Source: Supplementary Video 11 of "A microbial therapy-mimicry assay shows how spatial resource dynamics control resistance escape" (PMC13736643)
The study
The authors grow colonies from single engineered budding yeast (Saccharomyces cerevisiae, strain yNA16) cells on agar. Cells switch at random and irreversibly from thermosensitive to thermoresistant, changing fluorescence colour as they do. A shift from 30 °C (treatment off) to 35 °C (treatment on) mimics therapy: sensitive cells are designed to arrest at 35 °C, while resistant cells can keep dividing.

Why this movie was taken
It is an example colony from a test of several treatment schedules, here repeated cycles of 6.5 h on and 18 h off. Widefield fluorescence from above, single panel; display colours are blue for sensitive cells and yellow for resistant cells. The outline around the frame turns grey to indicate treatment. The paper does not explain the yellowish background in early frames. Imaging begins 24 h after seeding, one image every 30 min; the printed clock (h:min) runs from 00:00 to 164:00. Scale bar 1 mm.

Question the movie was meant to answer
Under this schedule, how do the colony's sensitive population and any resistant clones change in size and position over time, during and between treatments?

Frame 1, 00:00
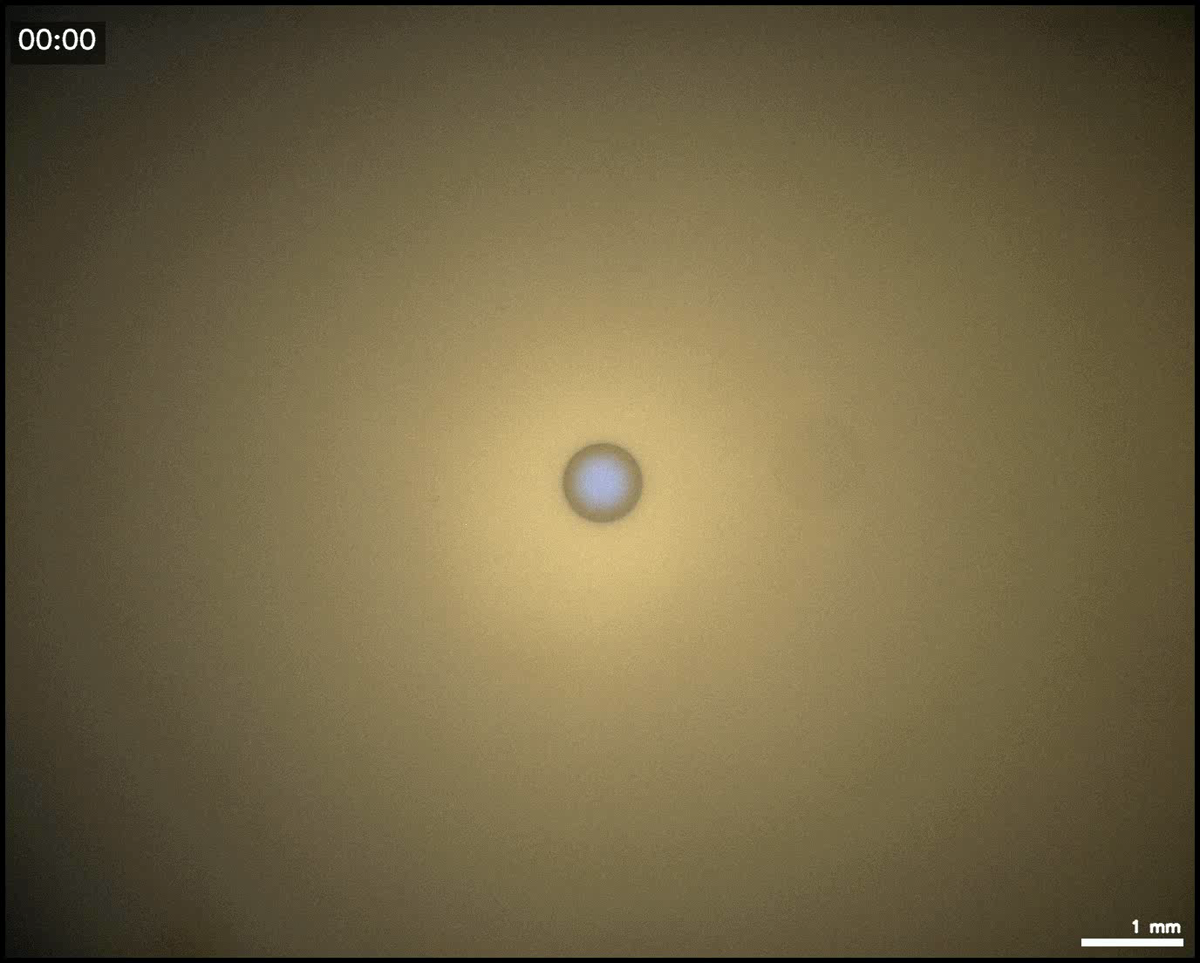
This colony is the clone of a single budding yeast cell, a dome of non-motile cells that enlarges only because its members bud and push their neighbours. In yeast colonies generally, outward expansion comes mostly from a rim of well-fed dividing cells, while cells behind it slow as nutrients run down. A cell's position therefore strongly affects its future: a lineage at the rim can widen into a sector, whereas one behind it tends to be left in place. In this strain, cells occasionally switch, permanently and heritably, from sensitive to resistant, and the fluorescence change marks each switched lineage. Cycling to 35 °C should repeatedly halt the sensitive majority; the test is whether resistant cells then gain ground, and whether sensitive cells recover in the 18 h breaks and keep them confined.

After 24 h of growth the colony is already about 0.8 mm across, smooth and circular, as expected if division has been even around its edge. The border shows no treatment. The sensitive-cell signal fills the centre and fades toward the rim, probably because the dome is thicker in the middle. No resistant clone is distinguishable, but the yellowish background, unexplained and overlapping the resistant display, could hide small ones.

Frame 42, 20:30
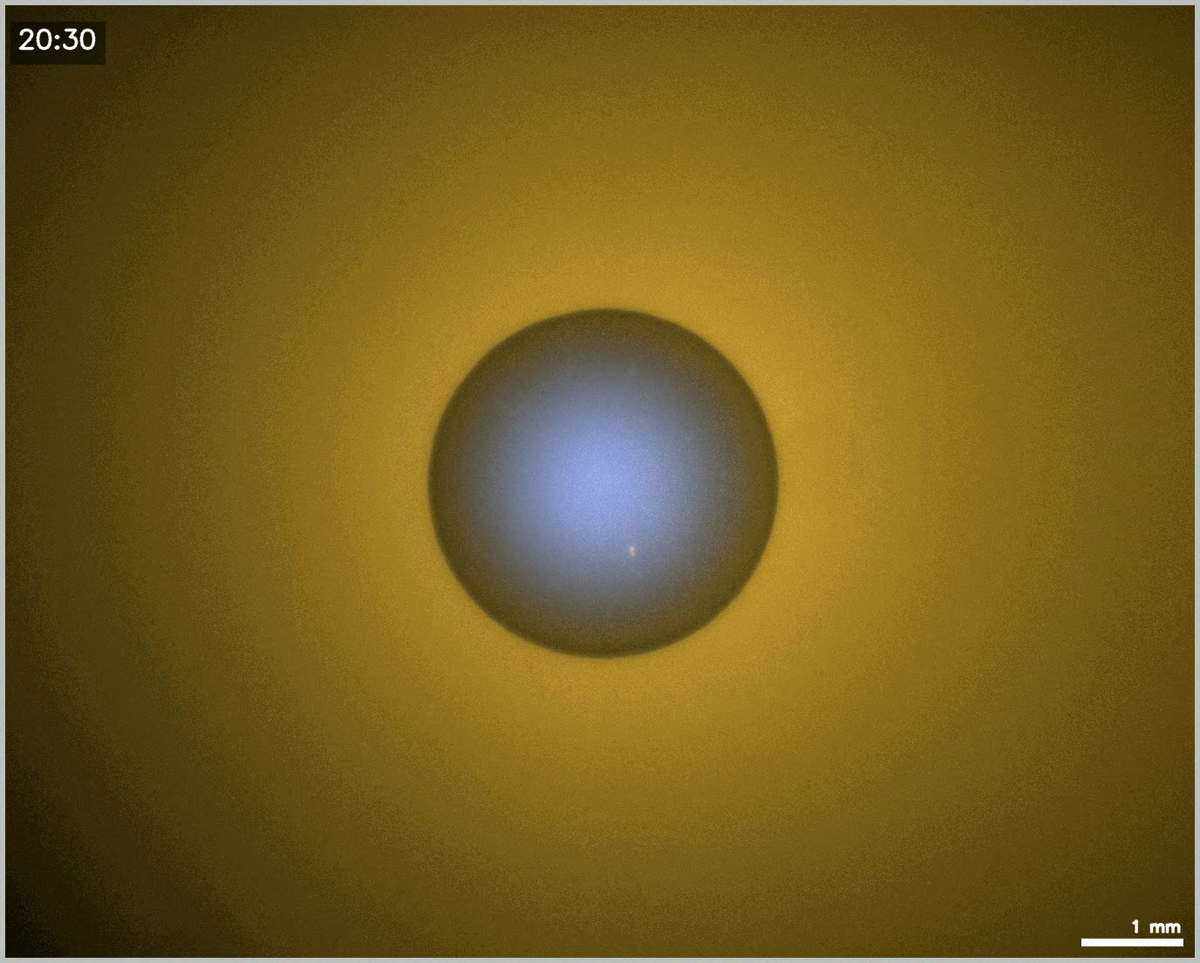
The sensitive cells have grown unchecked, widening the colony from about 0.8 to 3.4 mm. The radius advanced at a nearly constant 65 µm per hour, the pattern expected if a rim of fixed width feeds on fresh agar while the interior slows; if every cell still divided at full speed, the expansion would accelerate.

A resistant clone has now appeared as a small speck, faint by 10:00 and brighter since. It stays about 0.7 mm from the centre while the rim moves from roughly 0.4 to 1.0 mm beyond it, so the clone has been left behind among slowed, probably nutrient-poor cells. Its founder may have switched near the edge when the front passed, around 04:00–05:00, then lost its place there; a later switch in the interior is also possible.

Treatment began after 17:00. The front has not slowed measurably, so any arrest is too recent to see.

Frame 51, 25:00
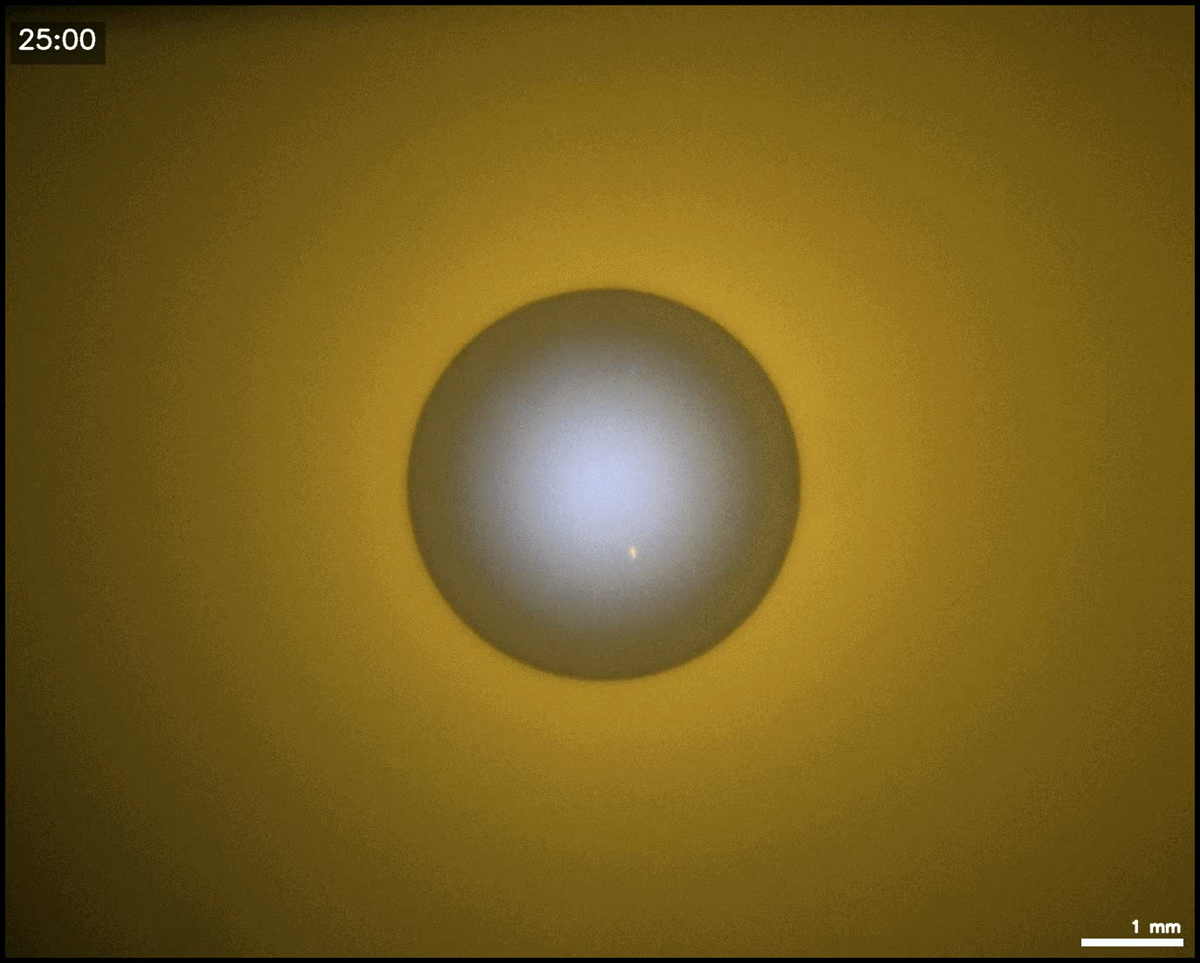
The sensitive cells are now losing their ability to drive the front, as expected if 35 °C is taking hold. Radial advance falls from about 55 µm per hour early in this interval to roughly 30 in its last hour, leaving the colony about 3.8 mm across. The decline is gradual, probably because cells must first lose the function of the thermosensitive component and can still finish divisions or swell before arresting. Nutrient depletion could also slow the rim; a rebound in the break, which has just begun, would favour the heat explanation.

The resistant clone gained little from this first treatment. It brightens slightly but remains a speck about 0.7 mm from the centre, now 1.2 mm behind the rim, so being able to divide at 35 °C probably does not help where food and space are short.

The resistant-channel signal also rises diffusely across the dome. That smooth pattern argues against many new switches and suggests autofluorescence or background, although the cause is unclear.

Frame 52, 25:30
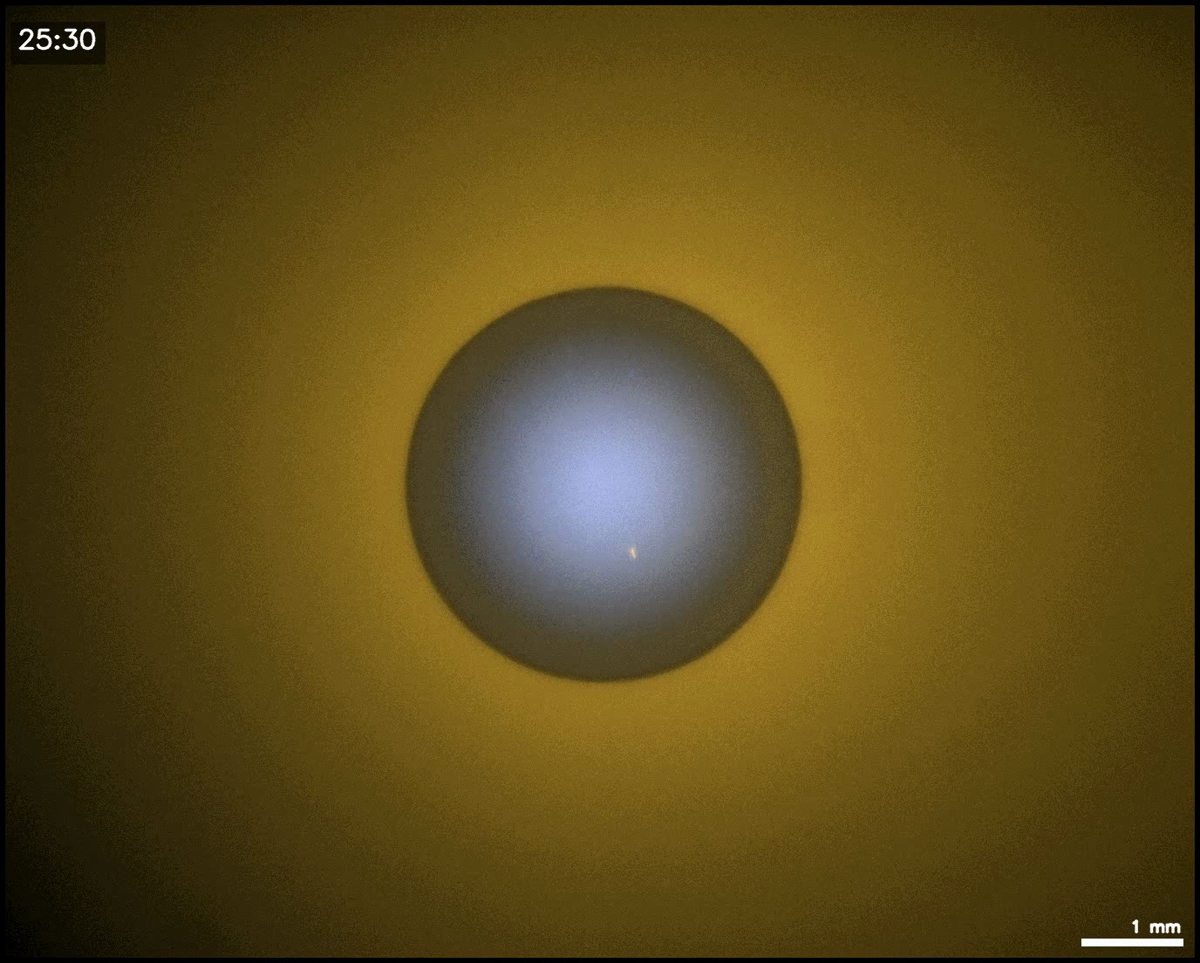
The sensitive cells are half an hour further into their first break, too early to show whether they have recovered. The front moves only about 15 µm, a rate of roughly 30 µm per hour that cannot be told apart from the end of treatment at this resolution. A lag would not be surprising: budding yeast typically need about 90 minutes or more per division, and arrested cells must first regain the thermosensitive function. The rebound test therefore remains open.

The resistant clone keeps its size and place, about 0.75 mm from the centre, as expected for a lineage embedded among slowed cells.

The diffuse resistant-channel signal falls over the colony and the bare agar alike, but mainly because it had flared for a single frame at 25:00, the first frame after treatment; it is now only slightly below its level at 24:30. Agar has no cells, and cells could not lose a stable protein this fast, so the flare reports background or imaging conditions rather than resistant cell number. Its timing at the switch hints at a link to the temperature change, but that is a guess.

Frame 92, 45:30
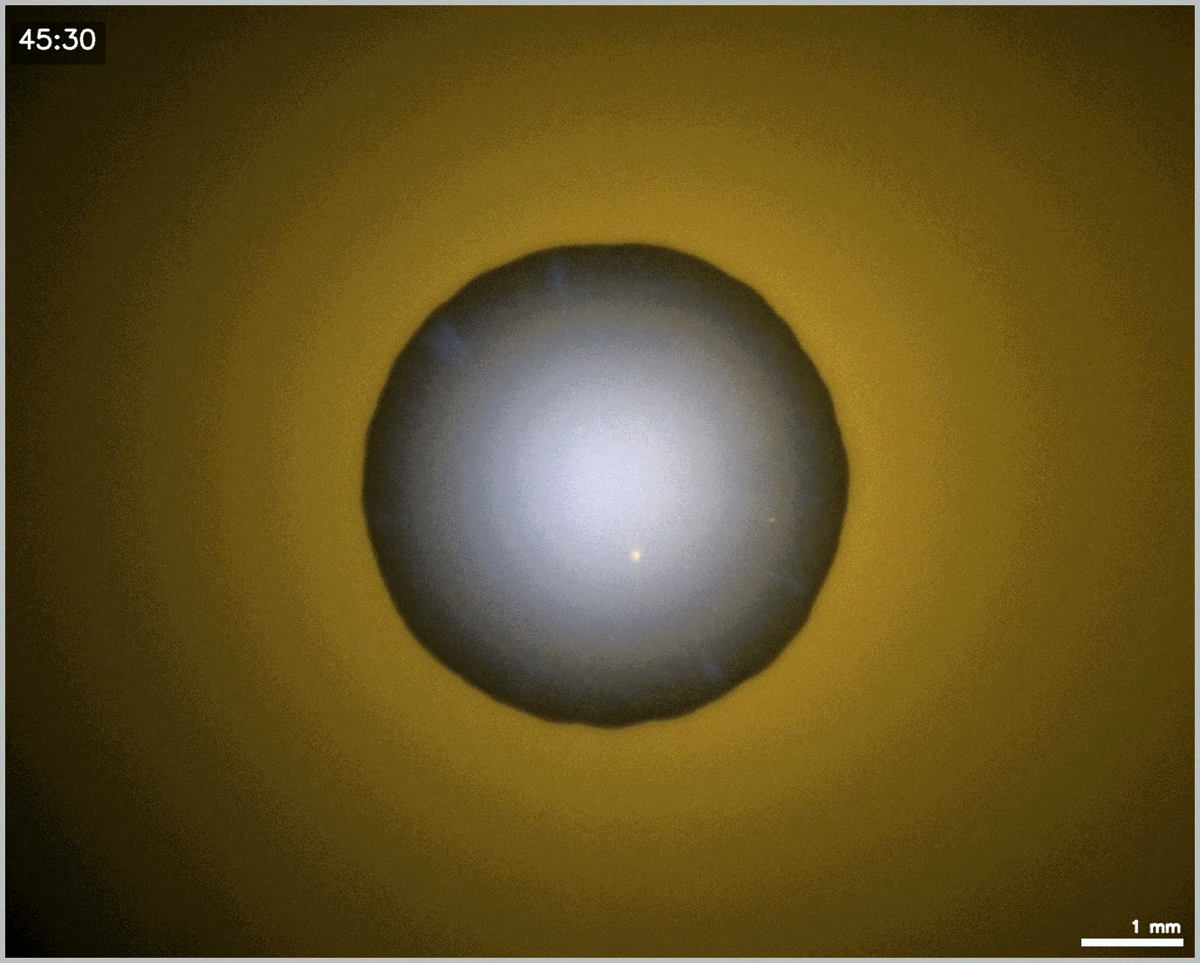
The sensitive cells do recover, which favours reversible heat arrest over nutrient loss as the cause of the slowdown, but they recover late. The front slows further after cooling, to about 10 µm per hour between 29:00 and 35:30, then accelerates to about 50 by the end, leaving the colony about 4.8 mm across. Probably the arrested cells must rebuild the thermosensitive function, and the few that resume first need several divisions to rebuild the rim. A second treatment began at 42:30 without yet visibly slowing the front, another delayed onset.

The once-smooth edge becomes scalloped, suggesting that neighbouring rim cells restarted unevenly. Patches of stronger sensitive signal appear at flattened stretches; these may be lagging cells that dilute their fluorescent protein less.

The first resistant clone enlarges only slightly, to about 0.1 mm, and shifts outward by barely 0.05 mm while the rim moves 0.45 mm, as expected in a slowly growing interior. A second, tiny speck emerges late, about 1.7 mm from the centre and 0.7 mm behind the rim. The recovering sensitive front has moved beyond both, leaving them confined.

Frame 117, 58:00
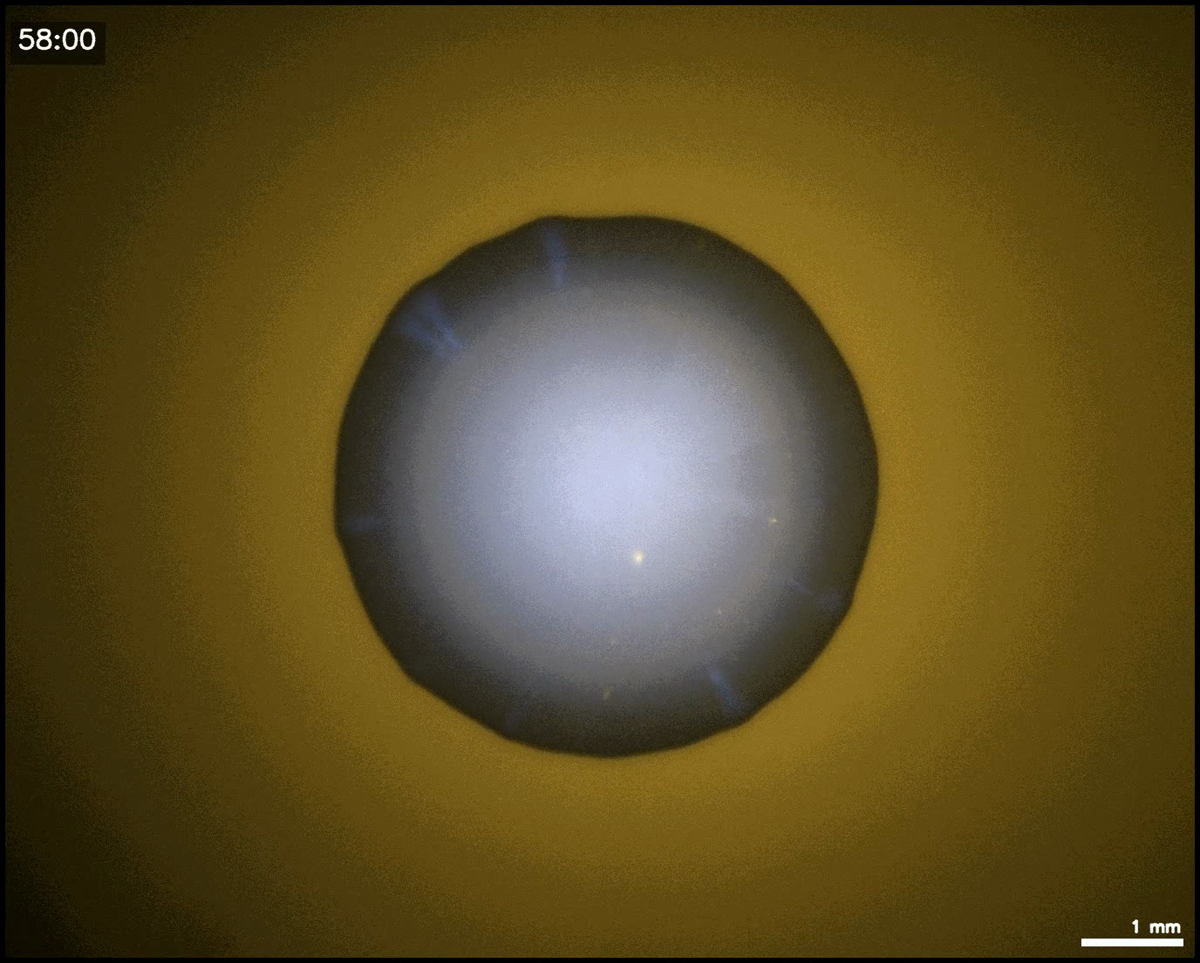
The second heat pulse works like the first: the sensitive cells are slow to stop driving the front and stay slowed well into the break. Radial advance is still about 35 µm per hour late in treatment, roughly 20 between 49:30 and 54:00, and only about 14 by 58:00, with the colony 5.4 mm across. Repeating this delay strengthens the case for reversible heat arrest, probably with lost function taking hours to restore.

Several faint resistant specks become distinguishable, about 1.5–2.1 mm from the centre and 0.6–1.1 mm behind the rim. They may be older switches grown visible. Both earlier clones hardly move, so even a nearly stalled sensitive front still encloses them. One further clone, at the limit of detection, lies only about 0.1 mm inside the rim, where fresh nutrients probably still reach it.

The sensitive-signal patches lengthen into radial streaks whose inner ends lie about 2 mm from the centre, near where the front stalled after the first pulse. This weakens my lagging-cell idea: they more likely trace lineages, or seams between lineages, carried outward from the few cells that restarted there.

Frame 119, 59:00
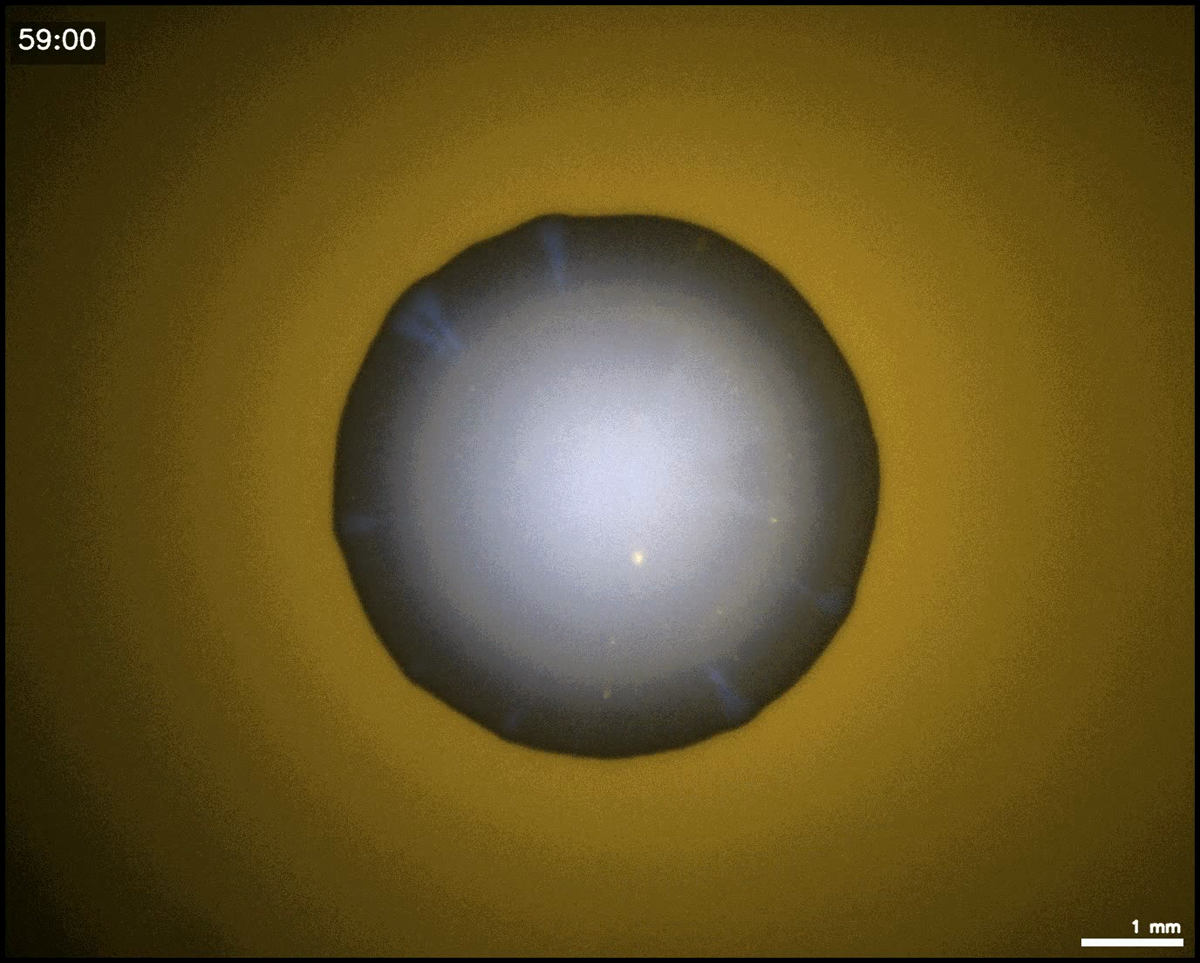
The sensitive cells remain stalled about 10 hours into their second break. The front moves only about 15 µm in this hour, barely more than can be measured, so the rim has not visibly resumed expansion. The timing matches the first break, when the front was still slow 10–11 hours after cooling, and fits slow recovery of thermosensitive function followed by regrowth of a dividing rim.

Most resistant clones hold their places well behind the edge, but the faint near-rim one, about 0.15 mm long, remains within 0.1 mm of it and is the best placed to grow while its neighbours are stalled. The brightness of all clones, and of the diffuse signal over colony and agar, drops at 58:30 and returns by 59:00, so this is an imaging fluctuation; the extra faint specks now distinguishable need not be new switches.

Because this swing happens mid-break, it weakens my earlier guess that the background follows temperature. It also means that brightening alone, which I cited for the first clone, is poor evidence of growth.

